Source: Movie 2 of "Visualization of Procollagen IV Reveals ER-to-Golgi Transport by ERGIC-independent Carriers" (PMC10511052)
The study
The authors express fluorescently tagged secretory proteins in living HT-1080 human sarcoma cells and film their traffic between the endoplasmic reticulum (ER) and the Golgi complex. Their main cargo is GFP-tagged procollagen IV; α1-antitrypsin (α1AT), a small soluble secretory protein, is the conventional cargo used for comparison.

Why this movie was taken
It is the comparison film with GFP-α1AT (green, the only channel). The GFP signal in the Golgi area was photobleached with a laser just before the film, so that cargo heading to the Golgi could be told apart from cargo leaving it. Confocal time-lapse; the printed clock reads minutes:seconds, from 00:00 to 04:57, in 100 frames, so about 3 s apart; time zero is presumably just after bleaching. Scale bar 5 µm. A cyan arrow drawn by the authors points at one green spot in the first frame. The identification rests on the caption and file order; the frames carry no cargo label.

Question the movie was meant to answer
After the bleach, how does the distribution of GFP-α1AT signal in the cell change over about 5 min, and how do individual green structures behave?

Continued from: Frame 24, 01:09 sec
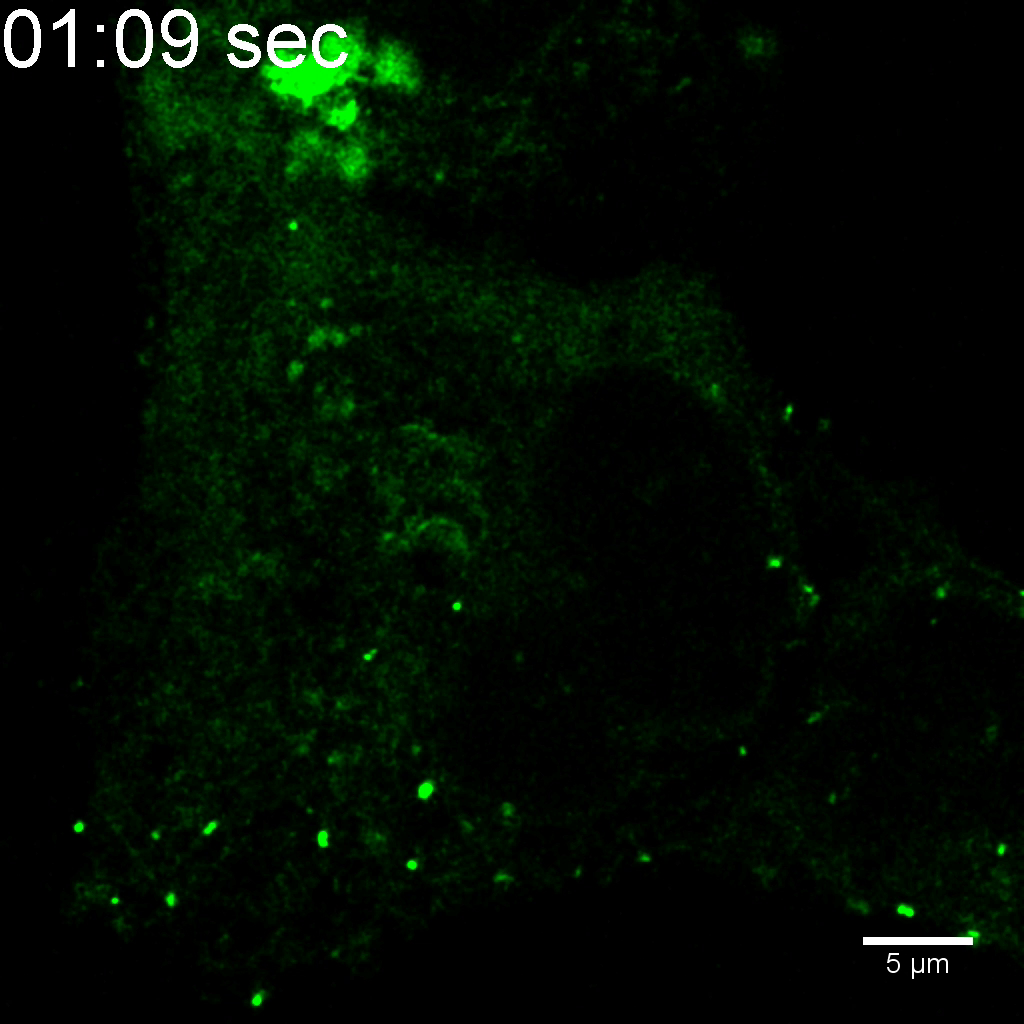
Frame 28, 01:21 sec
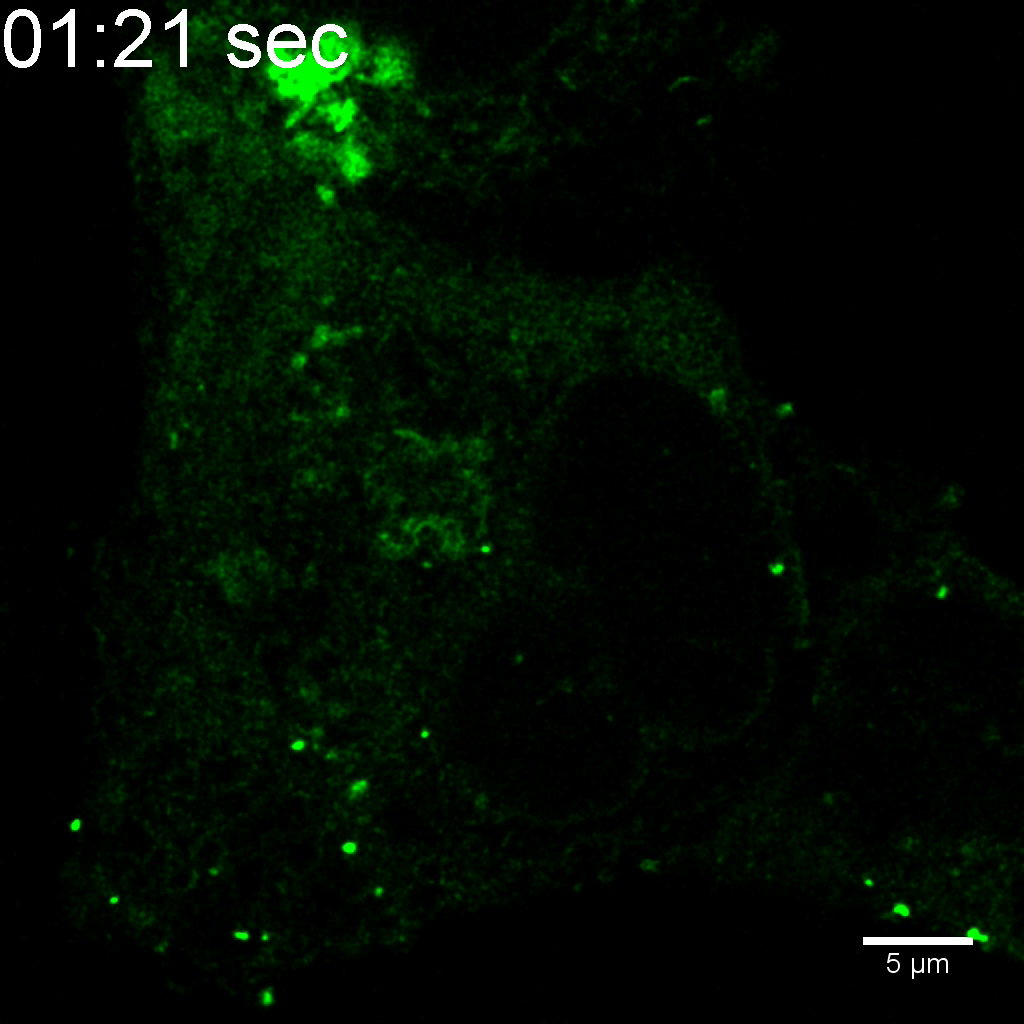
One small α1AT carrier now reaches the edge of the refilling Golgi, the clearest approach so far. The carrier that had paused below these membranes stays nearly still until 1:12, then moves about 2.2 µm by 1:15 and 1.4 µm by 1:18, if correctly linked. That pause and run (0.5-0.7 µm/s) fits microtubule transport. It then stops, still a distinct bright punctum at 1:21, so it may be tethered there but has not visibly fused.

The membranes show clearer loops at both ends by 1:18 and 1:21 and are now nearly twice as bright as just after the bleach, while the ER around them is not. That difference is hard to explain by focus alone and fits steady filling from ER cargo.

Nearer the edge, traffic runs both ways. An elongated carrier that had moved inward steps back outward by about 1.5 and 1.8 µm, with a pause between. The large carrier probably jumps about 3 µm toward the edge, then turns away from the nucleus; crowding makes its identity uncertain by 1:21. Bright puncta in the lower part of the cell are now clearly fewer than at the start, a possible sign that carriers loaded before the bleach are being used up. Nuclear-rim and left-edge puncta still hold.

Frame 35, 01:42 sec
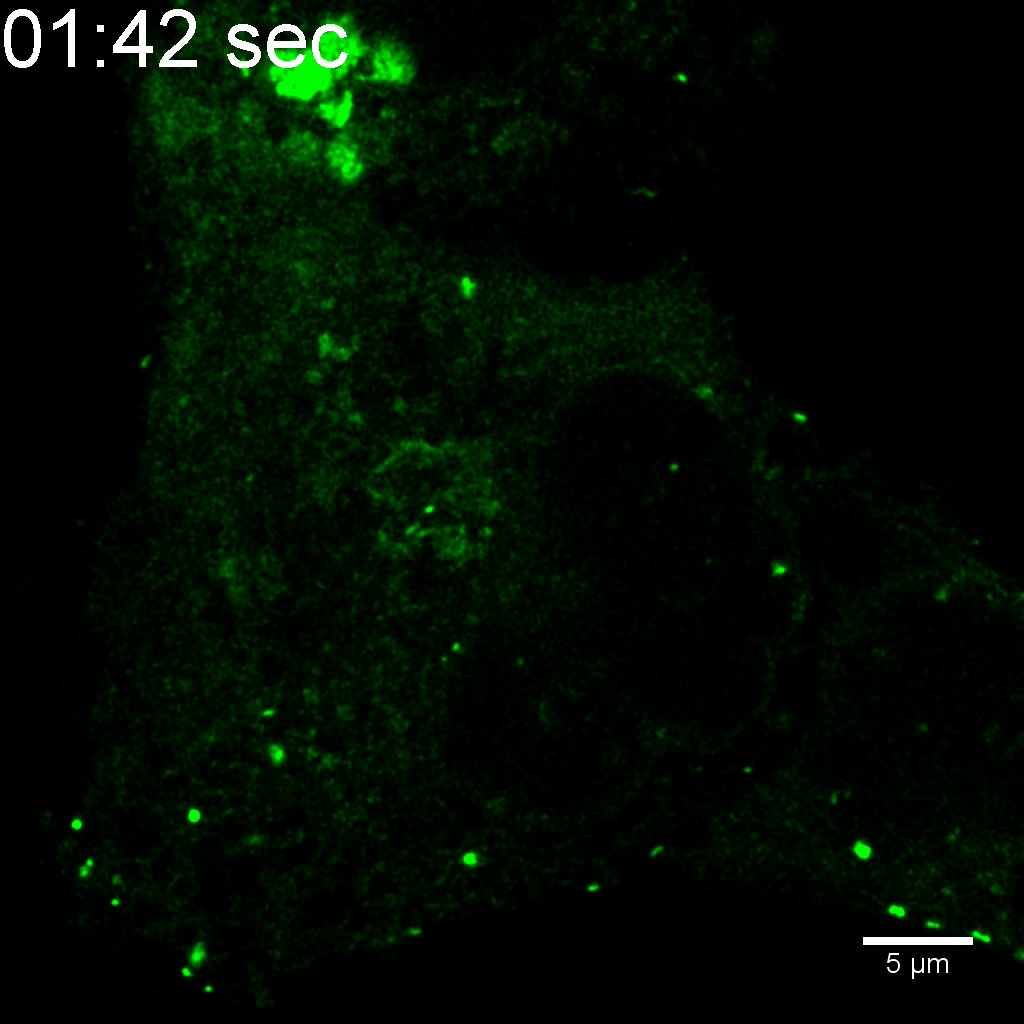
The carrier that had paused at the Golgi's edge is lost by 1:24, so what looked like tethering lasted only seconds. Fusion would fit, but so would leaving focus or departing, as no burst of α1AT signal marks the site. A second small punctum lies inside the ring of membranes from 1:36 to 1:42, shifting about 0.5 µm or less per step. It is a better candidate for docking, though a bud forming on the Golgi would look the same.

The ring stays outlined throughout and holds about twice the signal it had just after the bleach. The ER around the ring is little changed, while the mesh near the lower left corner has thinned by about a fifth.

Large carriers still switch between runs and pauses. One moves about 2.6 µm inward, pauses for 3 s, then backs up about 1.6 µm, if correctly linked; later, a two-lobed one runs about 3.4 µm away from the nucleus and stalls. Such bouts fit microtubule motors without revealing destination. Above the ring, a bright elongated carrier comes into view at 1:24, shifts about 1.5 µm between 1:30 and 1:33, then settles near the cell's upper edge, as if captured there. Nuclear-rim and left-edge puncta still hold.

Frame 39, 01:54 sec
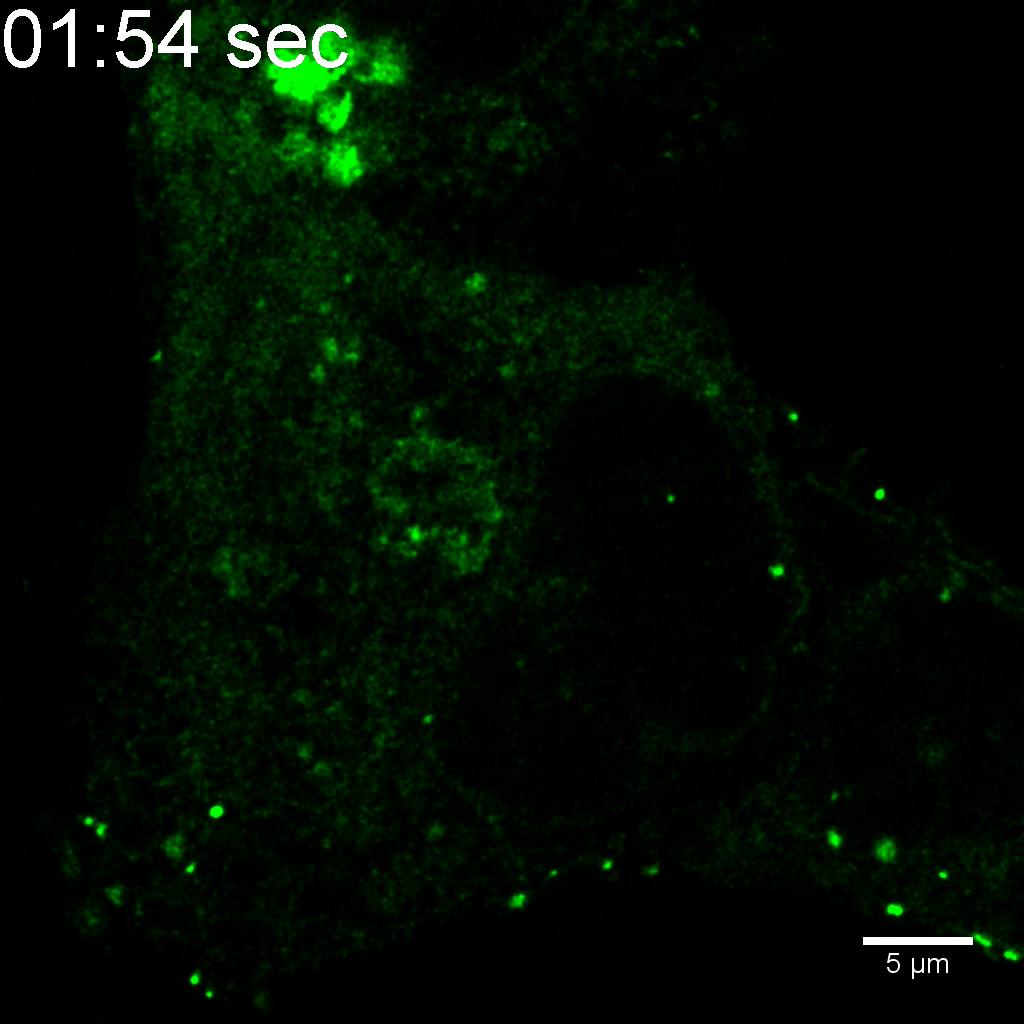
The refilling Golgi is now outlined as an almost complete ring of membrane, clearer at 1:51 and 1:54 than at 1:42 and more than twice as bright as just after the bleach. The ER around it has not gained, so this is net uptake of unbleached α1AT rather than a general brightening.

A possible delivery accompanies it. Two carriers appear about 2 µm below the ring's lower limb at 1:48; by 1:51 one may have moved about 2.6 µm onto that limb, where a bright spot then stays through 1:54. This could be docking or local cargo concentration, since the jump cannot be linked securely. The punctum I considered docked inside the ring is lost by 1:45, so that docking was not sustained.

Toward the lower left corner, two carriers travel outward side by side, about 1.2 then 1.7 µm per step, without merging. By 1:54 one has probably run some 3 µm back, while its partner may have become a halo by defocusing. Such shared bouts suggest a common microtubule track. The nuclear-rim punctum still holds.

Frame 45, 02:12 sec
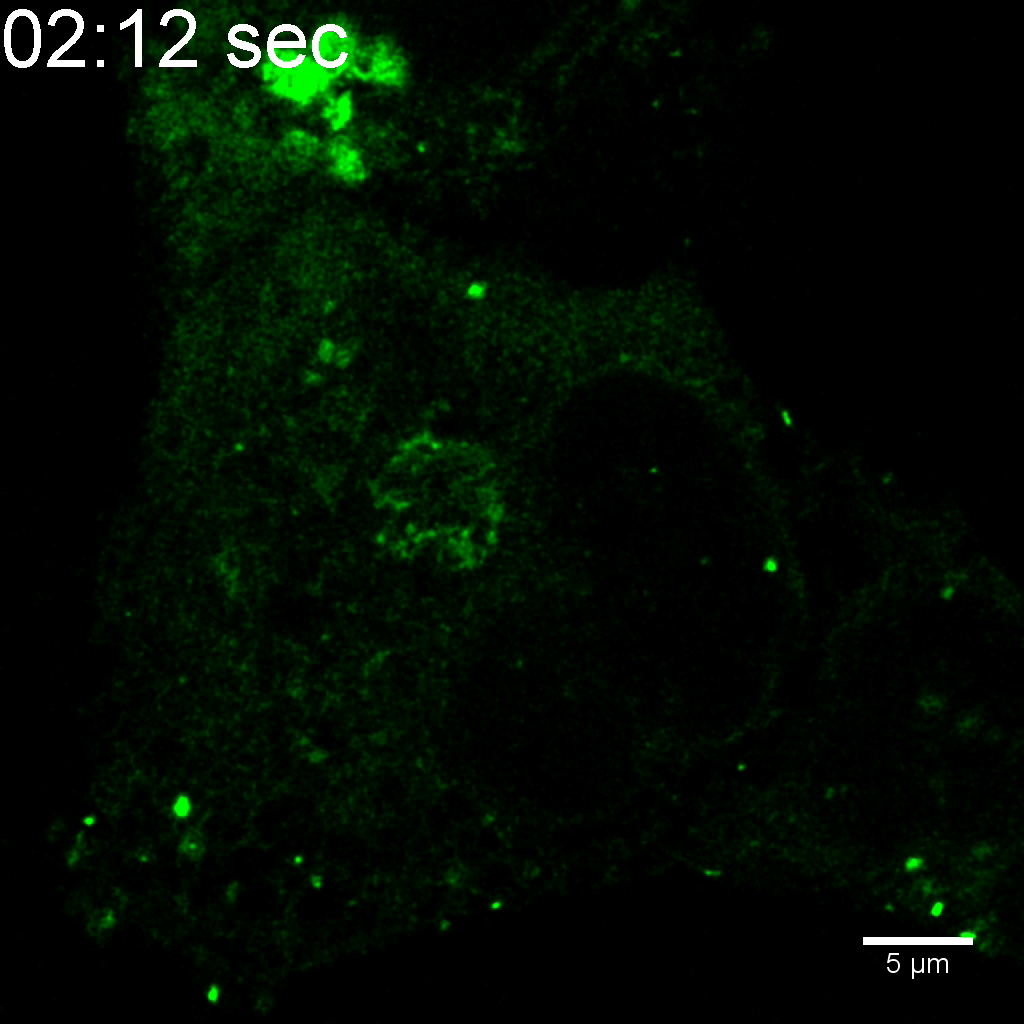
The Golgi is still refilling with unbleached α1AT: by 2:12 its ring is a sharper network of strands, more than twice as bright as just after the bleach. The ER mesh toward the lower left corner has meanwhile thinned by about a quarter, though the ER above the ring has not and the right-hand neighbour's is steady. Export toward the Golgi could contribute to this thinning; a change in the cell's thickness or focus there is the main alternative.

A small carrier makes a fast inward approach. If correctly linked, it runs about 5.5 µm toward the ring from 1:57 to 2:00 (1.8 µm/s, within the range of microtubule motors), nearly stops, then shifts 2 µm alongside the lower limb by 2:06. It is lost by 2:09, still about 2 µm short, so delivery is unproven. The bright spot I thought might have docked at the lower limb is gone by 1:57; fusion and spread of its cargo, or departure, would both fit.

Near the lower left corner, the large carrier lengthens, then has a small companion about 1 µm away from 2:00 to 2:09. Fission or a shared track is possible. The carrier that settled above the ring stays within about 0.5 µm and sharpens from 2:00. Since it was seen to arrive, it is more likely a tethered carrier than an exit site.

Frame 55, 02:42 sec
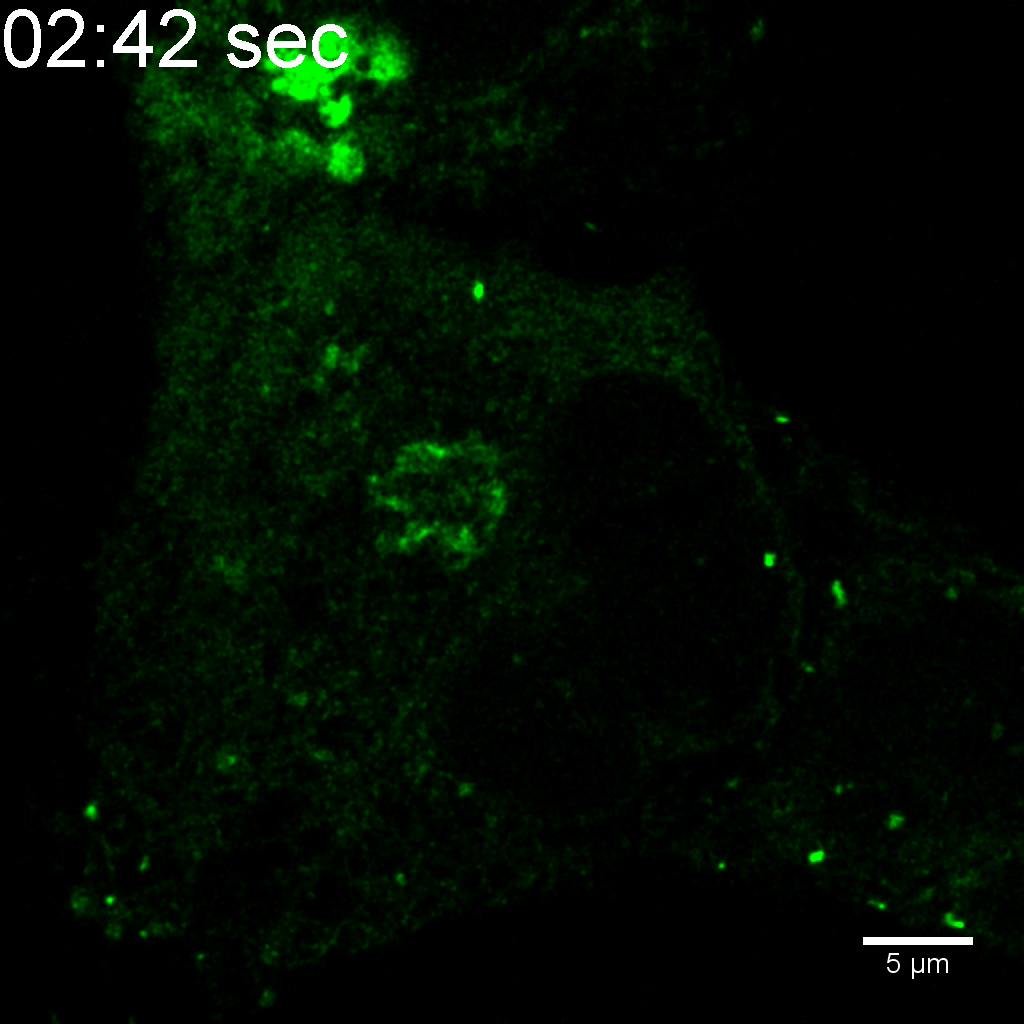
The bleached cell's Golgi now looks like a stable ribbon still slowly taking up α1AT: the same ring persists through 2:42, when its upper and right limbs look more continuous. It gains about a tenth over these 30 s, reaching about two and a half times its level just after the bleach. No bright carrier visibly merges with it, so refilling probably relies on deliveries too small or brief to catch at this sampling.

Bright puncta are meanwhile disappearing from this cell: its lower part holds only about a quarter as many as in the first seconds, whereas the right-hand neighbour keeps its number. Carriers loaded at the Golgi before the bleach would be secreted and replaced by dim ones, so this fits exhaustion of the last bright post-Golgi cargo.

Near the lower left corner, the compact carrier seen at 2:12 gives way to a broad patch by 2:15. A patch stays near that site until 2:33, tightens by 2:36, then may jump about 3 µm inward by 2:39 (1 µm/s). If it is one structure, a paused carrier below focus fits better than secretion. At the left edge, two puncta touch at 2:21 and only one remains by 2:27; fusion or departure would fit. The nuclear-rim punctum and the carrier above the ring hold.

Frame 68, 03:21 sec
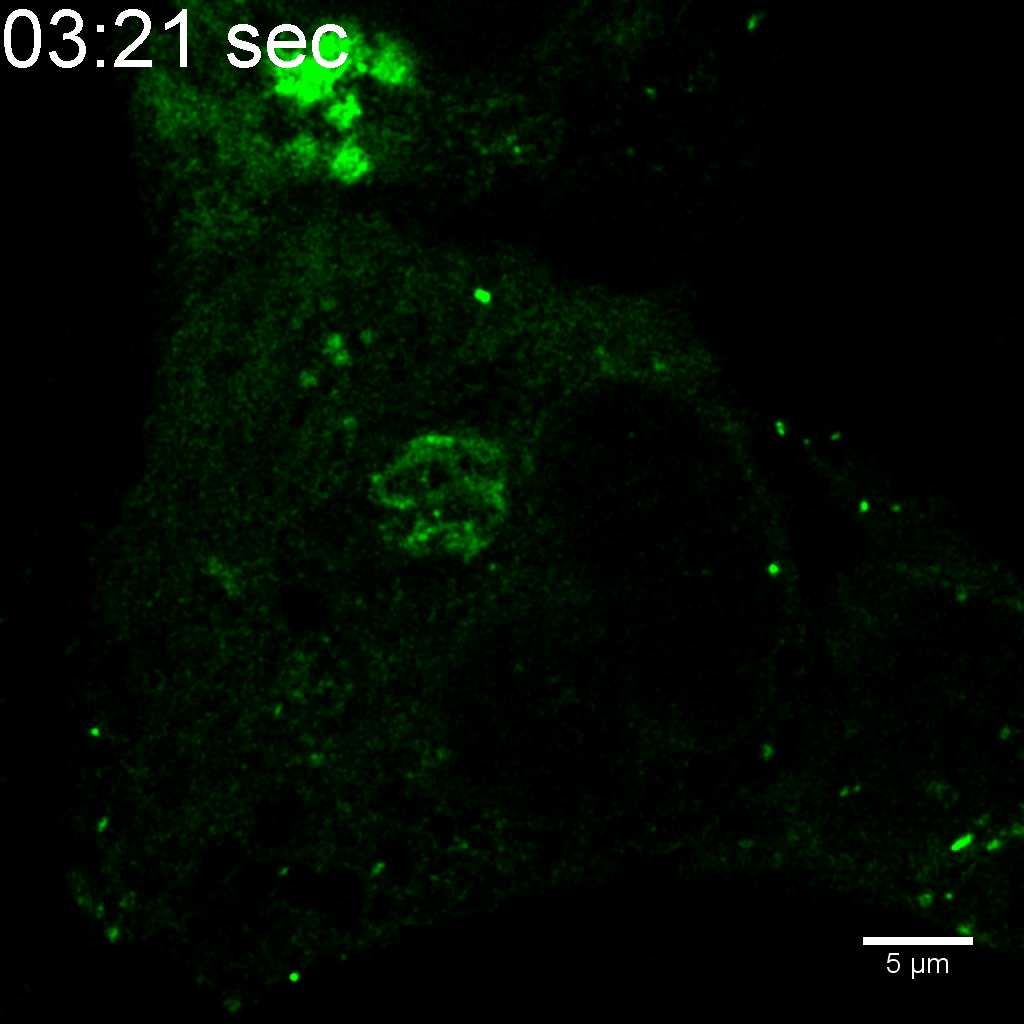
The Golgi ring is still slowly filling with unbleached α1AT. It keeps its shape while its upper arc becomes smoother and more continuous from 3:09, and faint signal now lies between its strands. The gain over these 39 s is modest, under a tenth, and partly confounded by focus. No bright carrier is seen merging, although a sharp punctum appears just inside the lower limb at 3:21. Delivery by many small, dim carriers remains the best guess.

The punctum above the ring is an elongated structure, under 1 µm long, that repeatedly changes tilt while shifting only about 0.3 µm overall. That suggests a carrier tethered or stalled at one point and free to swivel.

The weak upper-left cluster separates into several rounded bodies by 3:09-3:21. They could be intermediate-compartment clusters or endosomes; unlike the ring, they have not gained signal since the bleach.

Bright carriers stay scarce in the lower part of the cell, about a quarter of the starting number, while the right-hand neighbour's remain. Secretion without bright replacement would do this. In HeLa cells, secretory cargos fuse at hotspots beside focal adhesions (PMC6605799), but no fusion burst is visible here. The nuclear-rim punctum holds, and the ER mesh persists, thinner toward the lower left corner.

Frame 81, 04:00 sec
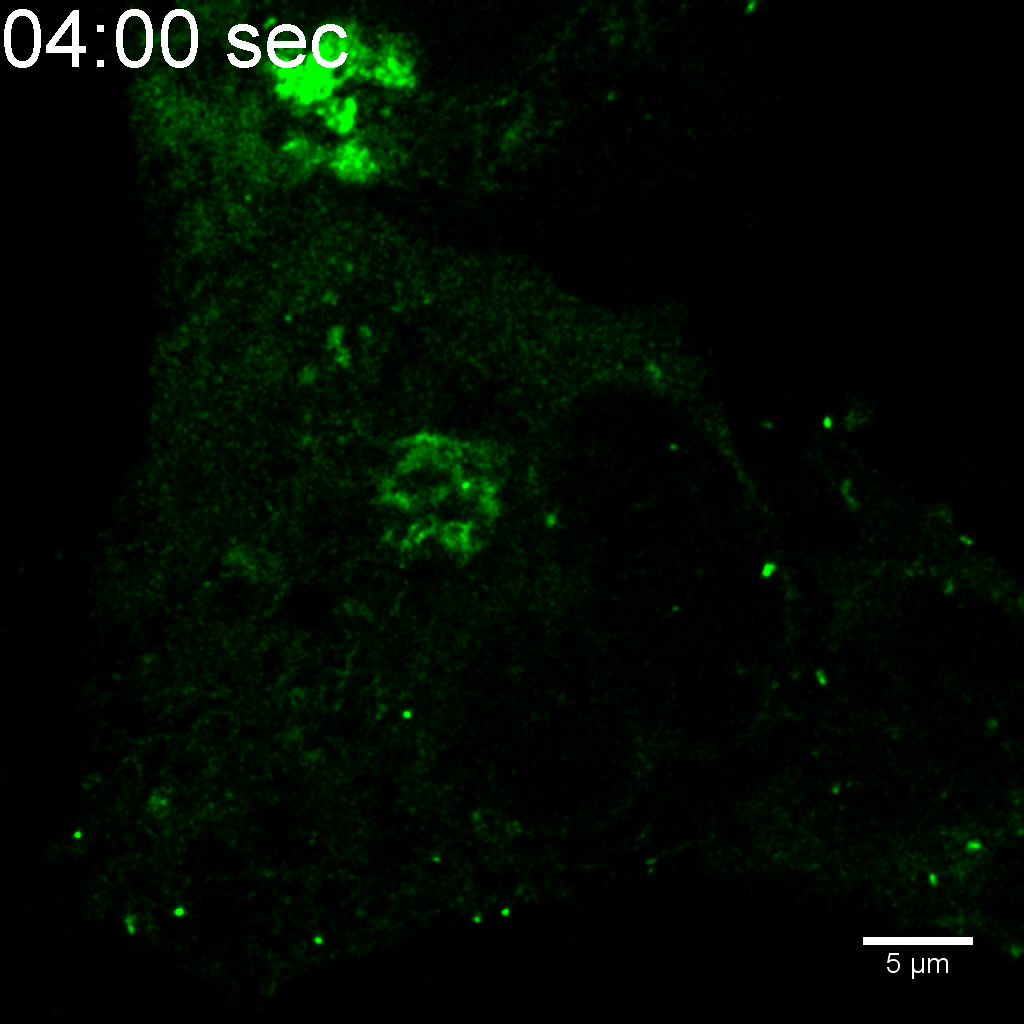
The Golgi ring still gains α1AT, by about a tenth over these 39 s, so import from the ER continues to outpace any export. Its upper arc, smooth at 3:21, becomes more broken, and the strands look more net-like. Small shifts in focus or remodelling of the ribbon would both do this, so the smoothing I noted was not lasting.

Two compact spots behave like docked carriers. The punctum just inside the lower limb, first seen at 3:21, stays within about 0.3 µm through 3:39 and is lost by 3:42, as fusion or departure would look. A second appears on the inner side of the right limb at 3:42 and holds through 4:00, drifting about 0.3 µm. Both outlast earlier docking candidates, but a local cargo concentration or an export bud would look alike. A punctum between ring and nucleus at 4:00 could be arriving or leaving.

The swivelling carrier above the ring shifts about 1 µm toward it at 3:30 and is gone by 3:33, as if released from its tether. The nuclear-rim punctum still holds, and the rounded upper-left bodies barely rearrange, unlike fast carriers.

A few bright carriers reappear near the lower left corner from 3:42, but the lower cell still holds only about a quarter of its starting number, so the clearance of pre-bleach carriers stands.

